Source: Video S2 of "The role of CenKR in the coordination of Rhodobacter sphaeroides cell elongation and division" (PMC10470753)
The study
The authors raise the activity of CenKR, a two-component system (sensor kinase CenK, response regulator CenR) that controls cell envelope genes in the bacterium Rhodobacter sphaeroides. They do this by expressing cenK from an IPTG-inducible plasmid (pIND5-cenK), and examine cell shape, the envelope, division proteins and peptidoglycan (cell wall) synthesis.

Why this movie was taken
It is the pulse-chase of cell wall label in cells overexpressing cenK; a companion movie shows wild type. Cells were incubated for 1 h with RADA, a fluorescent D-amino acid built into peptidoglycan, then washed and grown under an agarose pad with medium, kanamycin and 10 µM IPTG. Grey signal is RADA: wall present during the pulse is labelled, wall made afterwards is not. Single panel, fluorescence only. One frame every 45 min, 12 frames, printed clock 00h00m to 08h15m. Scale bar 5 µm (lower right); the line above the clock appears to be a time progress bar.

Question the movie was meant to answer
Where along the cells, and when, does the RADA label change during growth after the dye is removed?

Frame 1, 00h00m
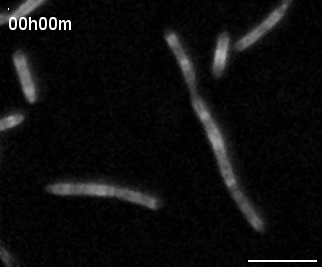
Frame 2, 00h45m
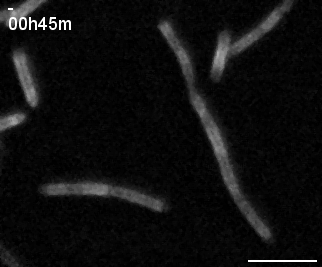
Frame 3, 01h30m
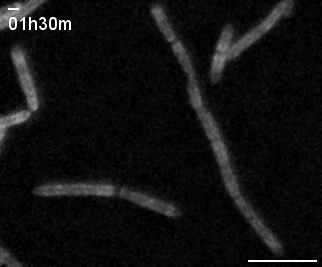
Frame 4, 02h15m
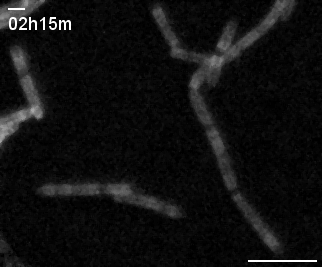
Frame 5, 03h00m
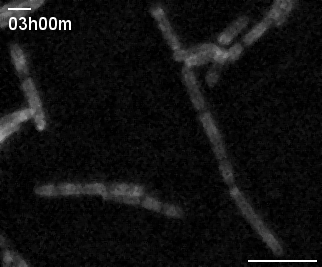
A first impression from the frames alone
Sites brightest at the end of the pulse may become the RADA-poor joints, so division sites may be chosen before the chase begins. Seen: at 00h00m the filament carries slightly brighter nodes at roughly 2, 6 and 11-12 µm from its upper end (my estimate from the contact sheet). By 01h30m, after about 25% growth, weak notches or breaks lie at about 2.5, 8 and 15 µm, close to where those nodes should have been carried. The short rod's bright middle is likewise split by a dark band with bright flanks. Inference: wall synthesis sites active late in the pulse stay active in the chase, so new unlabelled wall splits their own recently labelled wall. Known: midcell zones normally move from elongation to septation. In long cells this would mean several zones persist in parallel instead of new ones being picked at random. The nodes are faint and frame 1 is slightly blurred.

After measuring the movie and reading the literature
Some dye-bright wall bands become division joints
In one long bacterial filament, three or four of five later dark joints formed at or beside bands that held most cell-wall dye when the dye was removed, but only one of these matches is secure in every check, and the shorter cells and the normal strain do not clearly show the same link.

The reader claimed that the brightest RADA bands at the end of the pulse become the RADA-poor joints, so division sites might be chosen before the chase. The tests that would settle this (an FtsZ or ZapA marker, brightfield, a two-colour pulse, many filaments) cannot be run on this movie, and the cells outside one filament mostly go against it.

The bands are real. The filament carries four interior nodes in frame 1, one more than listed, and the pattern recurs in frame 2 (r=0.87). Summed label stays within 2% while length grows 28%, so the signal follows growth and not bleaching or display scaling. One notch near 5 µm from the upper end is already there in frame 1: an older constriction.

Five joints were mapped back. Four of five fall within 0.35 µm of a node, against 21% expected by chance, and the match survives a null that keeps joint spacing (intensity p 0.004-0.011 for two registrations). Quality differs. One joint (7.4) is secure. Two (9.28, 13.38) rest on frame 3 notches and frame 4 folds. One (3.84) sits on its node by length scaling but on its dim flank by cross-correlation. One (5.02) lies in a trough. With only the three joints trackable in frames 4-5, two of three match and the intensity test fails (p=0.087). Counting all shallow dips removes the distance effect.

In the other four cells only one of five joints lies on a bright node, and that is the midcell of a small rod. The 8 µm rod splits at the edges of its bright zone, the left rod in a nearly flat region, the top-right filament in an existing trough; three shorter cells pooled give p=0.12. Wild type begins nearly even and then loses midcell label. The paper's Fig 4D cell keeps its brightest site as a pole cap.

The best reading, for this filament only, is pre-septal growth: zones already inserting wall keep doing so and later septate, several at once because division is delayed. Mechanism is inferred. The paper supplies multiple pre-septal sites and a locked-ring model but no band-to-joint comparison; its FtsZ foci, 0.8 per µm, are denser than the joints, so a ring need not mean a joint. A doubly labelled septum that opens remains possible.

The nearest known result is several unlabelled pre-septal zones in E. coli filaments (PMC6269477). What is left as new is the link from pulse-bright band to later joint, seen in one filament. This is a small, tentative case of a known kind.

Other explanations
1) Nodes are nearly finished septa, doubly labelled, whose dark notch is the gap as daughters part. For: narrow notch with bright edges at 13.38. Against: the 7.2 node is about 1.5 µm wide; joints deepen over time. Untestable without brightfield; about 15%.
2) Chance or registration. For: one filament, 2-3 joint dependence, weak frame 2-3 registration, two joints not traceable past frame 3, shallow dips at chance (p=0.45). Against: p 0.004-0.011 against spacing-preserving shifts. About 20%. Shared geometric placement (13.3 is the middle of the segment above the old constriction) fits both this and the main explanation.
3) Optical artefact (focus, thickness): nodes recur in frame 2 (r=0.87), label total constant. Under 5%.

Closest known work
Nearest: PMC6269477 (passages read): E. coli HADA-labelled filaments chased with aztreonam show several non-labelled pre-septal zones at potential division sites. Same: several zones per filament, pulse then dark. Left as new: asking whether the dark sites were the bright ones at pulse end.
PMC12130487 (passages read): FDAA chase with ZapA at the future division site; two-colour pulses; cites the source paper for bidirectional midcell elongation in R. sphaeroides. Differs: normal-length cells, one zone.
PMC5061873 (passages read): E. coli filaments divide at earlier potential sites; no label tracking.
PMC8429850 (passages read): C. crescentus HADA at midcell before constriction.
PMC6381277 (passages read): R. sphaeroides HADA at the division plane.
PMC10470753 (source, opened): same strain and movie; persistent rings and several synthesis sites; no band-to-joint comparison.

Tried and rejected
First profile scripts failed or had wrong coordinates for the lower rod, redone. Two registrations compared: the joint at 3.84 moves off its node under cross-correlation, so it is now called ambiguous. All shallow frame 3 dips: no distance effect (p=0.45). Trackable-only joints: intensity p=0.087. One-sided growth considered for the lower rod (flanks 96 vs 59) but filament flanks are nearly balanced, so not adopted.

